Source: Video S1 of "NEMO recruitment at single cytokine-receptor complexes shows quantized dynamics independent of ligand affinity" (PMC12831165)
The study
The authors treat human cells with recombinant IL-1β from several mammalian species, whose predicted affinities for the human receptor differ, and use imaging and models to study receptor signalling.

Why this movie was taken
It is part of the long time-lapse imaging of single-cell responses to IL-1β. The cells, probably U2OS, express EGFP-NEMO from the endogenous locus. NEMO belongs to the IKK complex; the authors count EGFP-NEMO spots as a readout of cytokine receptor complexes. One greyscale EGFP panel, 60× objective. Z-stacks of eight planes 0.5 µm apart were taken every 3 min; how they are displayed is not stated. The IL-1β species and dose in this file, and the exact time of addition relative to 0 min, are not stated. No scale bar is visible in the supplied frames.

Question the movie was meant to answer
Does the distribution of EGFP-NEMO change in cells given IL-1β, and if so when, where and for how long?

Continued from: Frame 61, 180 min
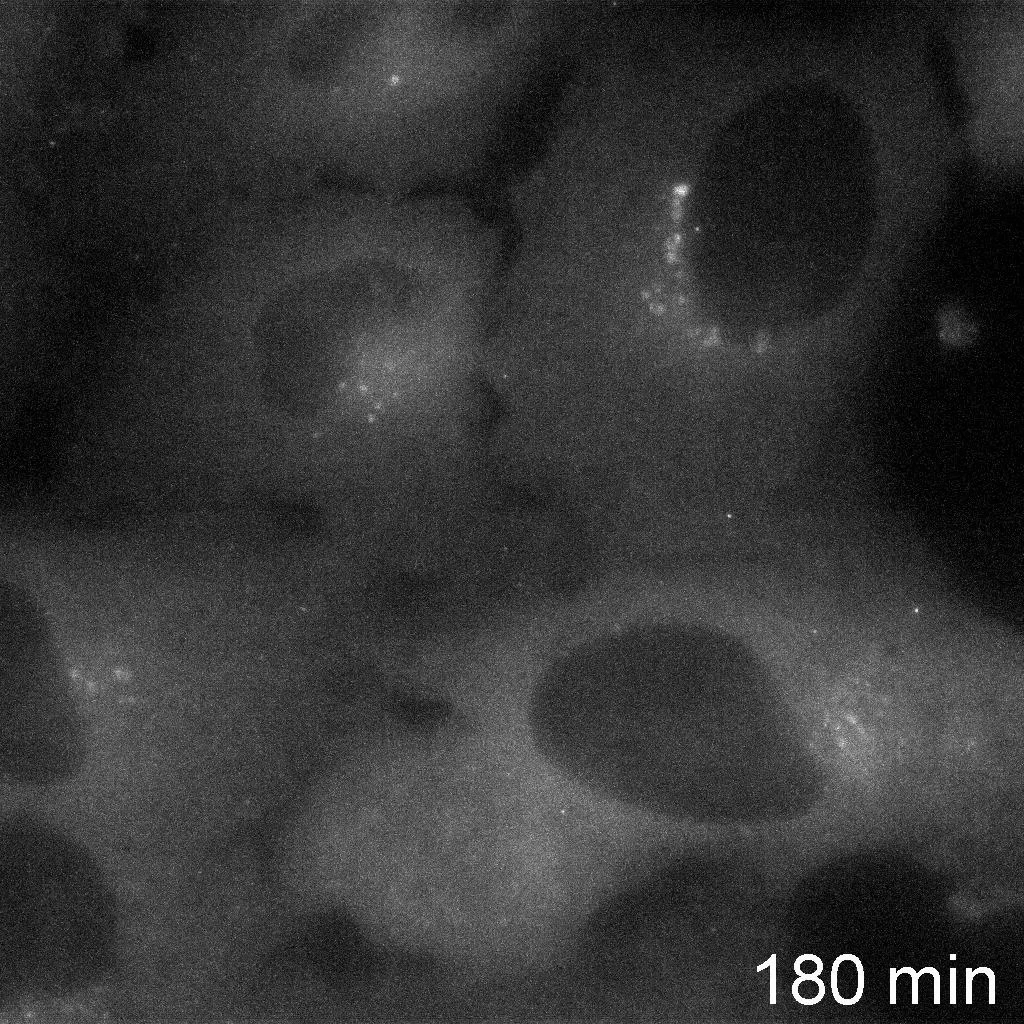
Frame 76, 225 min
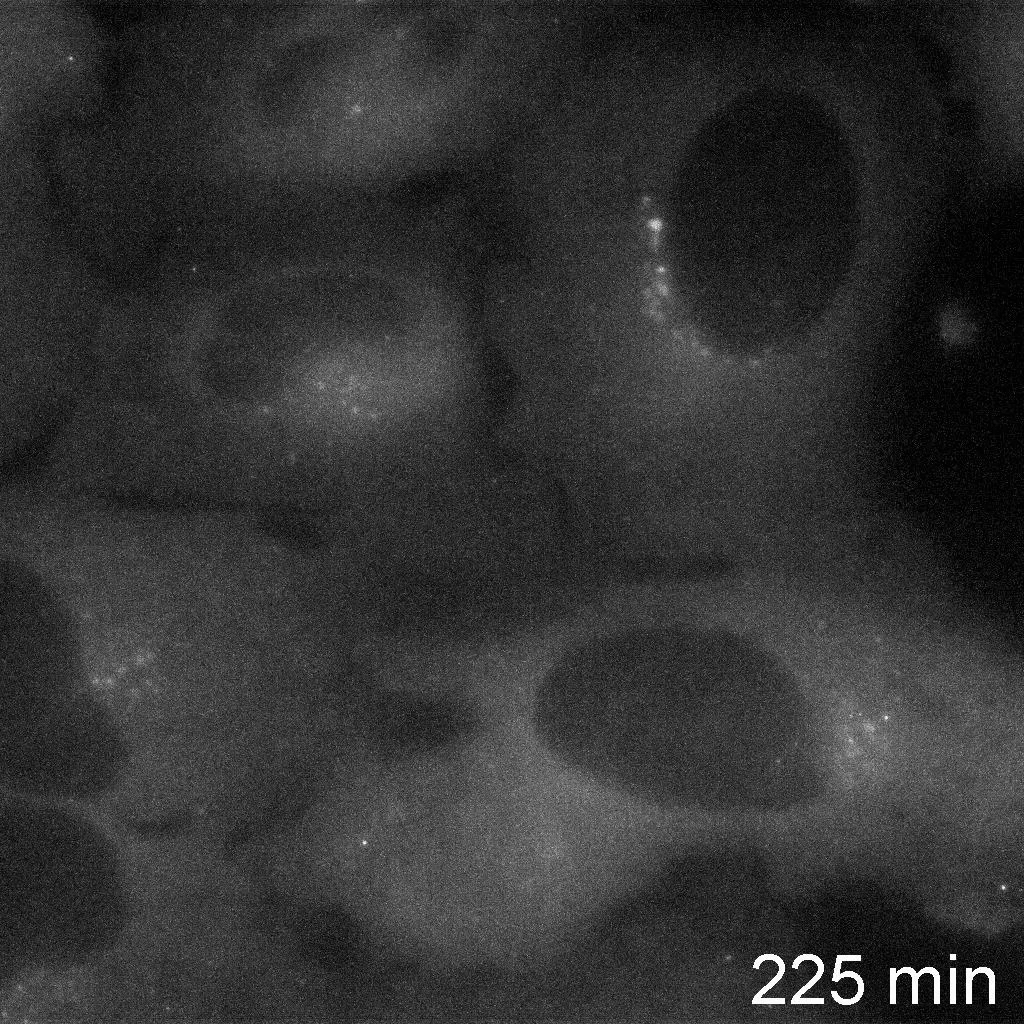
The cells remain in their post-response state: NEMO stays dispersed in the cytosol, nuclei stay dark, and no second wave of assemblies forms. Isolated sharp spots keep turning up in changing places, without accumulating. They could be rare new complexes or mobile remnants. More than three hours after onset, this fits lasting desensitisation or exhausted ligand, and without a fresh dose of cytokine the movie cannot separate the two.

The juxtanuclear dots travel with their nuclei. In the upper right cell the line still hugs the nuclear edge as the nucleus shifts, and in the upper left cell the group stays in the nuclear indentation while the nucleus moves and flattens. This again favours organelles held near the nucleus, probably lysosomes or late endosomes. The lower central cluster also persists, with a few dots more distinct.

The gap beside the upper left cell closes slowly. Diffuse signal creeps back over about 45 min, and by 225 min it has regained most of its level before the retraction, with a new seam forming against the neighbours. Thin cytoplasm has probably respread into the space, which fits retraction at 177 min and rules out a momentary focus lapse.

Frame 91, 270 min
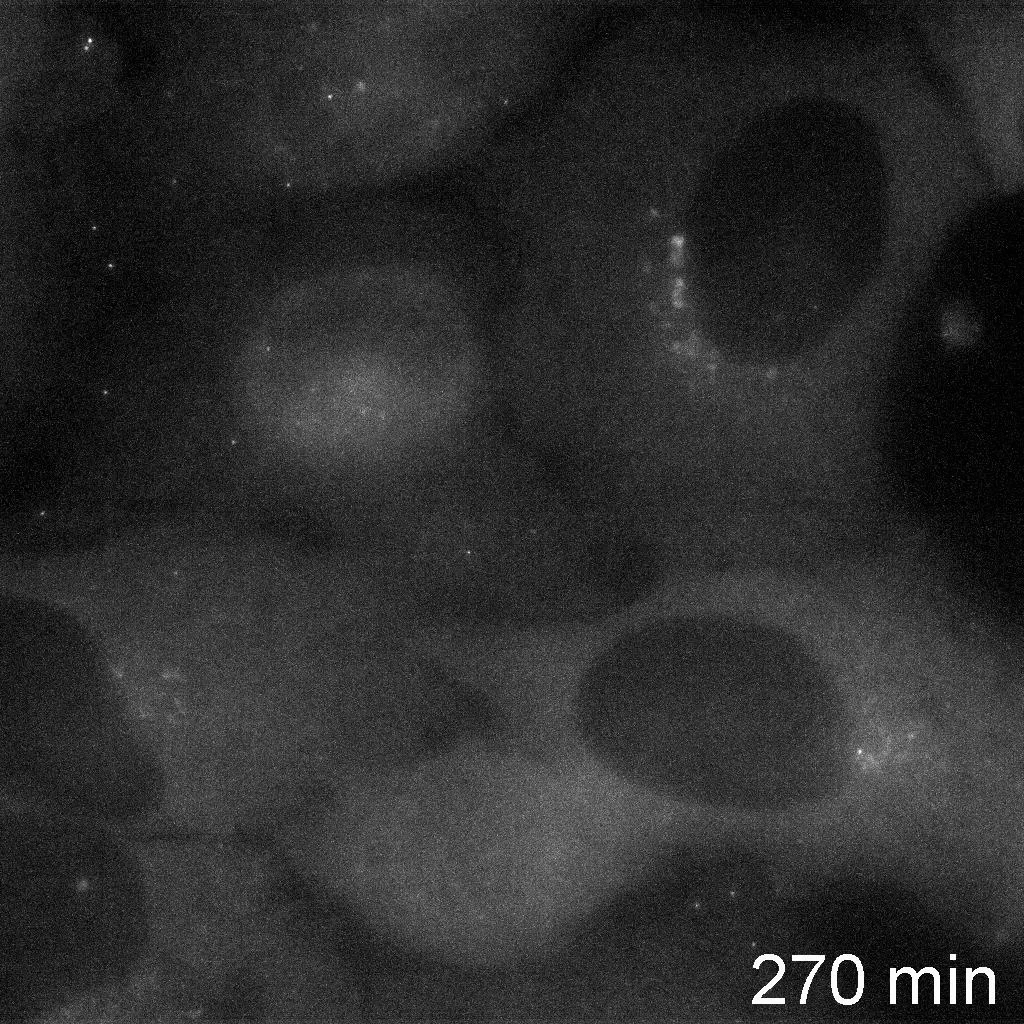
The cells still build no second wave of NEMO assemblies, but the upper left cell retracts again. At 264 min it has a dark nucleus ringed by cytosolic NEMO and a closed seam with its outer neighbours; by 267 min the thin cytoplasm there has gone dark, and by 270 min the cell is a compact, rounded body with its nucleus barely distinguishable. The same abrupt loss occurred at 18, 63, 93, 123 and 177 min and each time the gap refilled, so this is probably another contraction that thickens the cell and lifts its nucleus out of the focal plane. Rounding for mitosis or death cannot be excluded at this moment, but neither division nor blebbing is visible. The top neighbour's nucleus blurs too, so it may be pulled along, although nuclei elsewhere stay sharp. NEMO entering an intact nucleus is therefore not shown.

Several sharp spots are scattered across the darkened region at 270 min, so that ground is in focus and probably still holds a very thin layer of cell. They could be rare complexes or remnants, made easier to see by the lower background. Elsewhere, juxtanuclear dots still travel with their nuclei and the soluble pool stays cytosolic.

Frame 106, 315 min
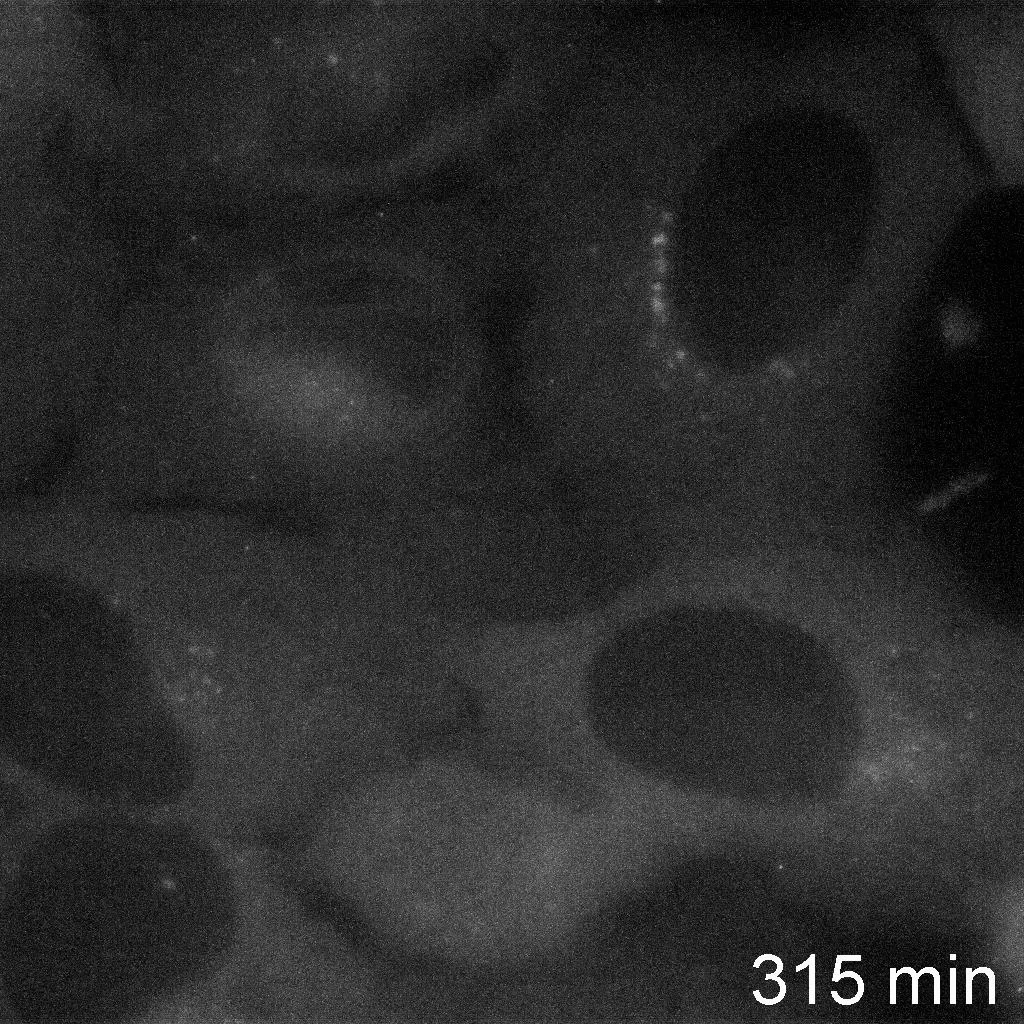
The upper left cell has respread rather than dividing or dying. Its dark nucleus re-emerges within a rim of cytosolic NEMO by about 285 min and stays visible, so its rounding at 267 to 270 min was a transient contraction, with no sign that NEMO entered the nucleus. The neighbour above regains a dark nuclear area by about 300 min. The darkened area beside the upper left cell refills with diffuse signal, back to its earlier level by about 290 to 306 min, and a seam between the cells closes again, probably as thin cytoplasm spreads back. Sudden retraction followed by slow respreading is typical of cells testing their adhesions and gives no evidence of a late cytokine response.

The cells still mount no second wave of NEMO assembly. A handful of sharp spots gather in that area at 300 min but are mostly gone by 306 min, fitting brief complexes or mobile remnants rather than renewed signalling. Desensitisation and exhausted ligand remain equally possible. The upper right cell's juxtanuclear line persists along its nuclear edge, as expected of long-lived organelles.

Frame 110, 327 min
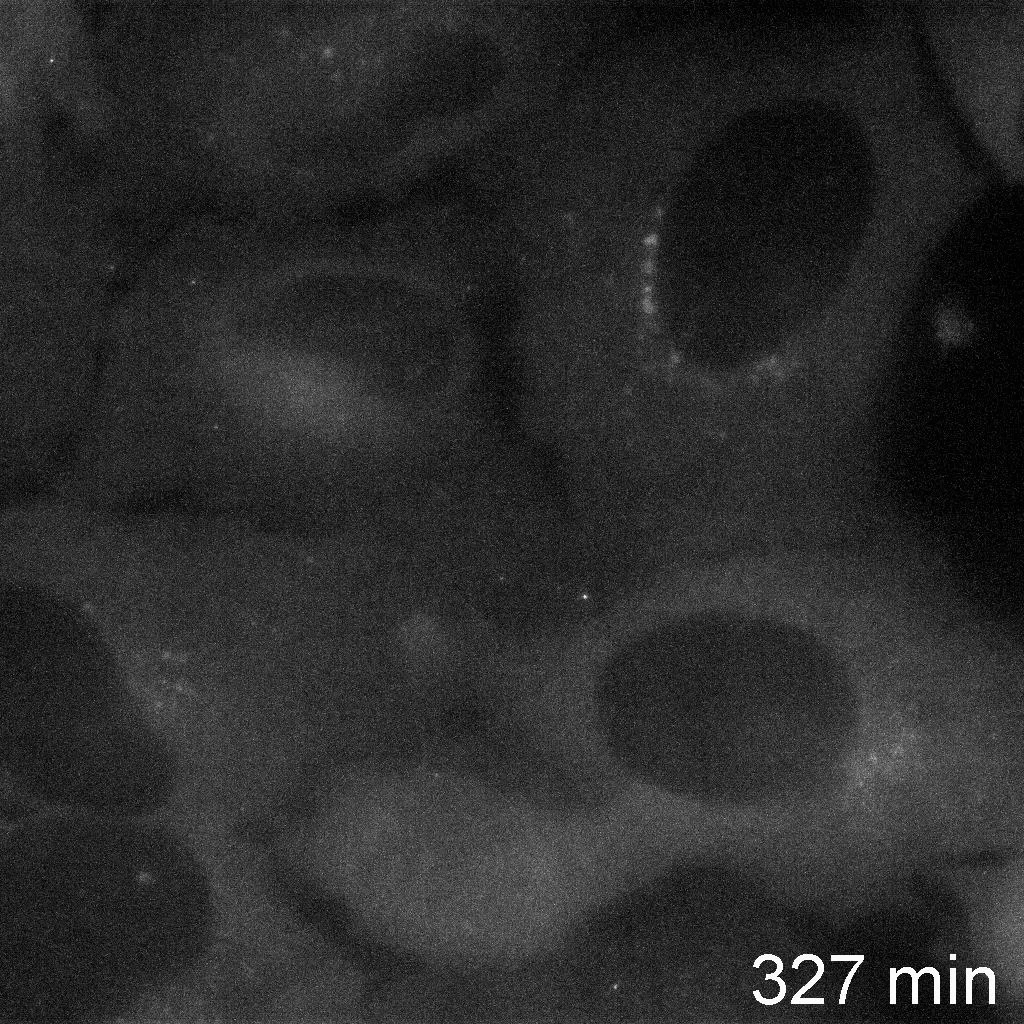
The cells still hold NEMO in the soluble cytosolic pool, excluded from the nuclei, and build no second wave of assemblies more than five hours after onset. A few sharp spots appear in the thin area left of the lower central cell at 321 and 324 min, but they do not match in position from frame to frame and do not accumulate. They could be rare, brief receptor complexes or fast-moving remnants; 3-min sampling cannot separate these.

A dot over the lowest left nucleus behaves differently, staying with the nucleus through every frame as it drifts. The neighbouring juxtanuclear cluster and the upper right cell's line also persist, as expected of stable organelles rather than complexes turning over.

The lower central cell's left margin gives way between 315 and 321 min, leaving dimmer ground beside its nucleus. This is probably a thin edge retracting, ordinary motility rather than NEMO loss, since its perinuclear signal stays similar.

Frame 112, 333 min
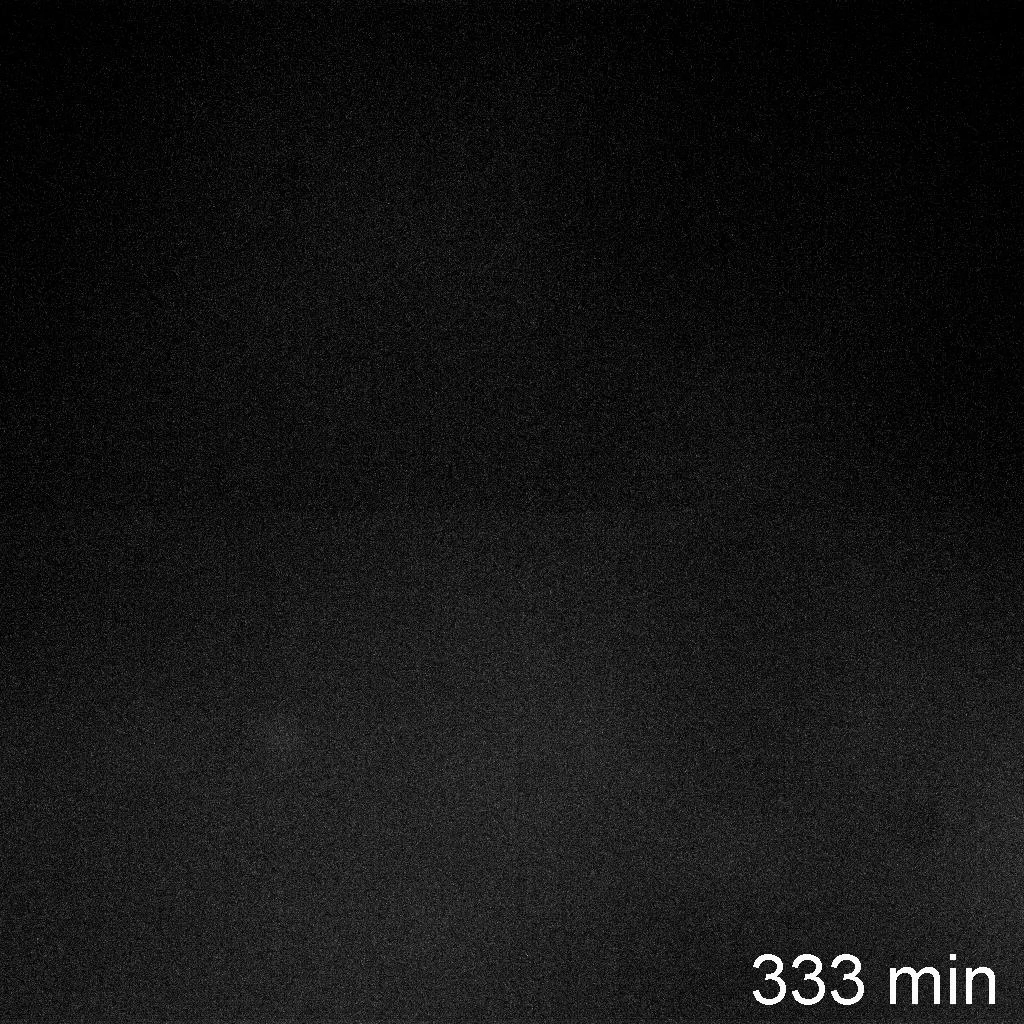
The cells give no readable sign of a response here, because the field leaves focus at 330 min and is almost featureless by 333 min. All cells lose nuclear outlines and juxtanuclear clusters together within 3 min, which fits a shift of the imaging planes far better than NEMO degradation or release from the cells. The missing spots therefore cannot count as further clearance, and NEMO's exclusion from nuclei cannot be judged.

The 330 min frame does hint at cell shape. Diffuse NEMO signal survives as broad mounds where the cytosol was already brightest: below the upper left nucleus, in the bright body at the lower centre, and beside the lower central nucleus. These are probably the tallest parts of the cells, seen from planes above them, so their brightness may reflect thickness rather than concentrated NEMO. The few small features visible there could be material above the cells and are not evidence of new complexes.

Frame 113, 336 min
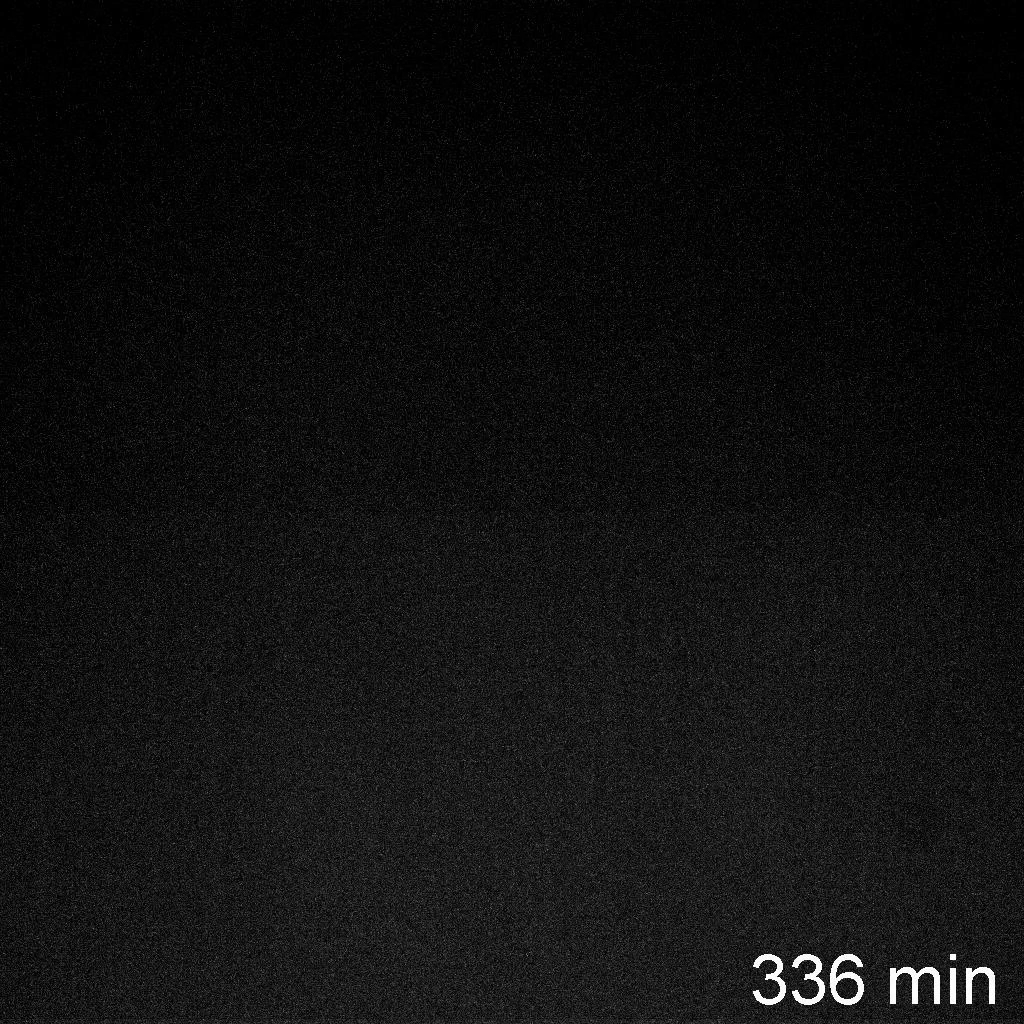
The cells' state cannot be read at 336 min: even the faint haze that remained at 333 min has faded, leaving no nuclear outline, juxtanuclear cluster or NEMO spot in any cell. The last diffuse brightness, toward the lower right and lower left, flattens into near-uniform background, as expected if the imaging planes are still moving away from the cell layer. Simultaneous loss of soluble NEMO and of the long-lived juxtanuclear organelles from every cell would need mass detachment or lysis, which this frame alone cannot exclude but nothing before 330 min foreshadowed.

The last usable evidence on the response is therefore from about 327 min: NEMO cytosolic, nuclei dark and no second wave of assemblies. Whether the cells stayed quiet after that is unknown, and the absence of spots here should not be counted as clearance or desensitisation.

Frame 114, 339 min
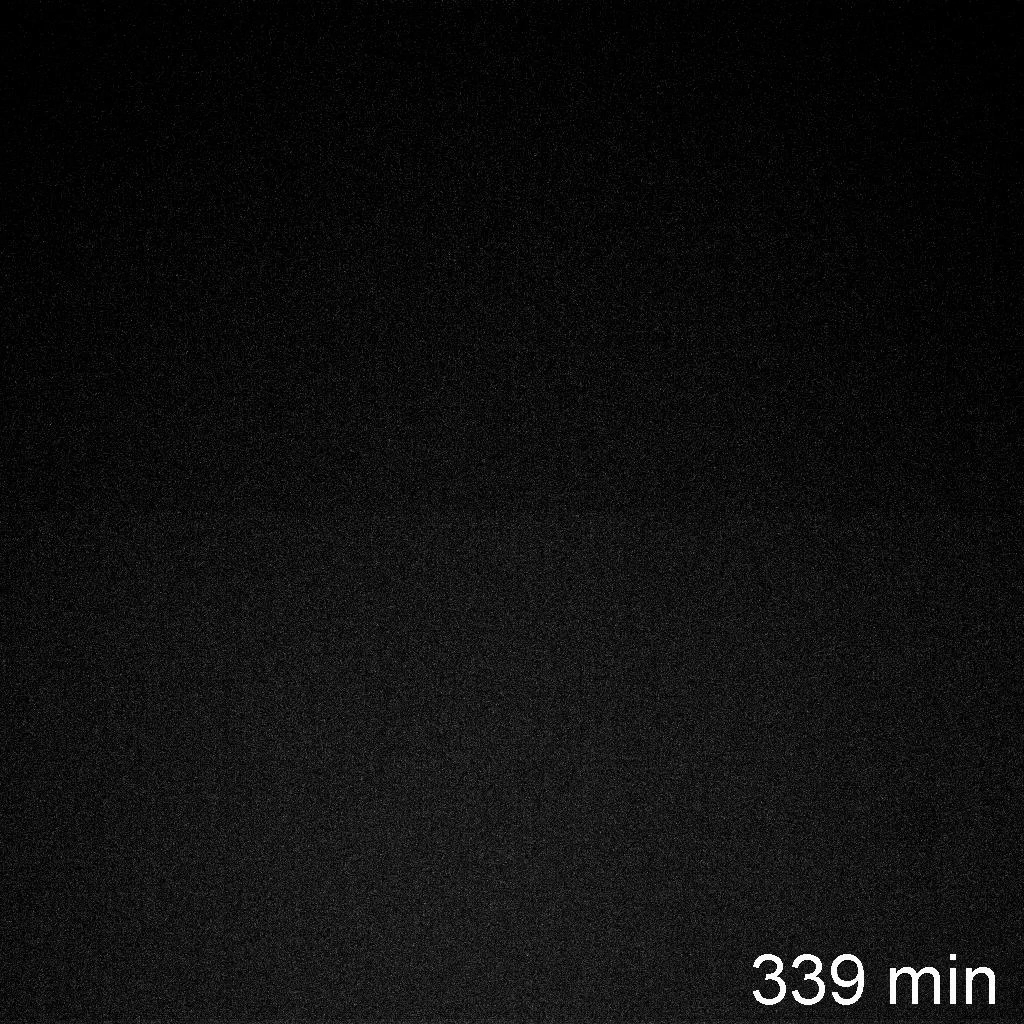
The cells remain unreadable at 339 min: no nucleus, juxtanuclear cluster or NEMO spot returns, so the frame neither extends nor contradicts the quiet state last seen at about 327 min. The lower right dims slightly further, leaving one broad, smooth glow over the lower centre, which could be light from cells far out of focus, fluorescence of the medium or uneven illumination. A straight step in brightness across the middle of the field cuts through this glow and is probably a camera effect, so the brighter lower half should not be read as more NEMO there. This also tempers my 336 min note, where some of the last diffuse brightness may have been background rather than cells.

The cells may still be attached and intact below the imaging planes. Detachment or lysis cannot be excluded unless focus returns, and NEMO's location and any late receptor complexes remain unknown.

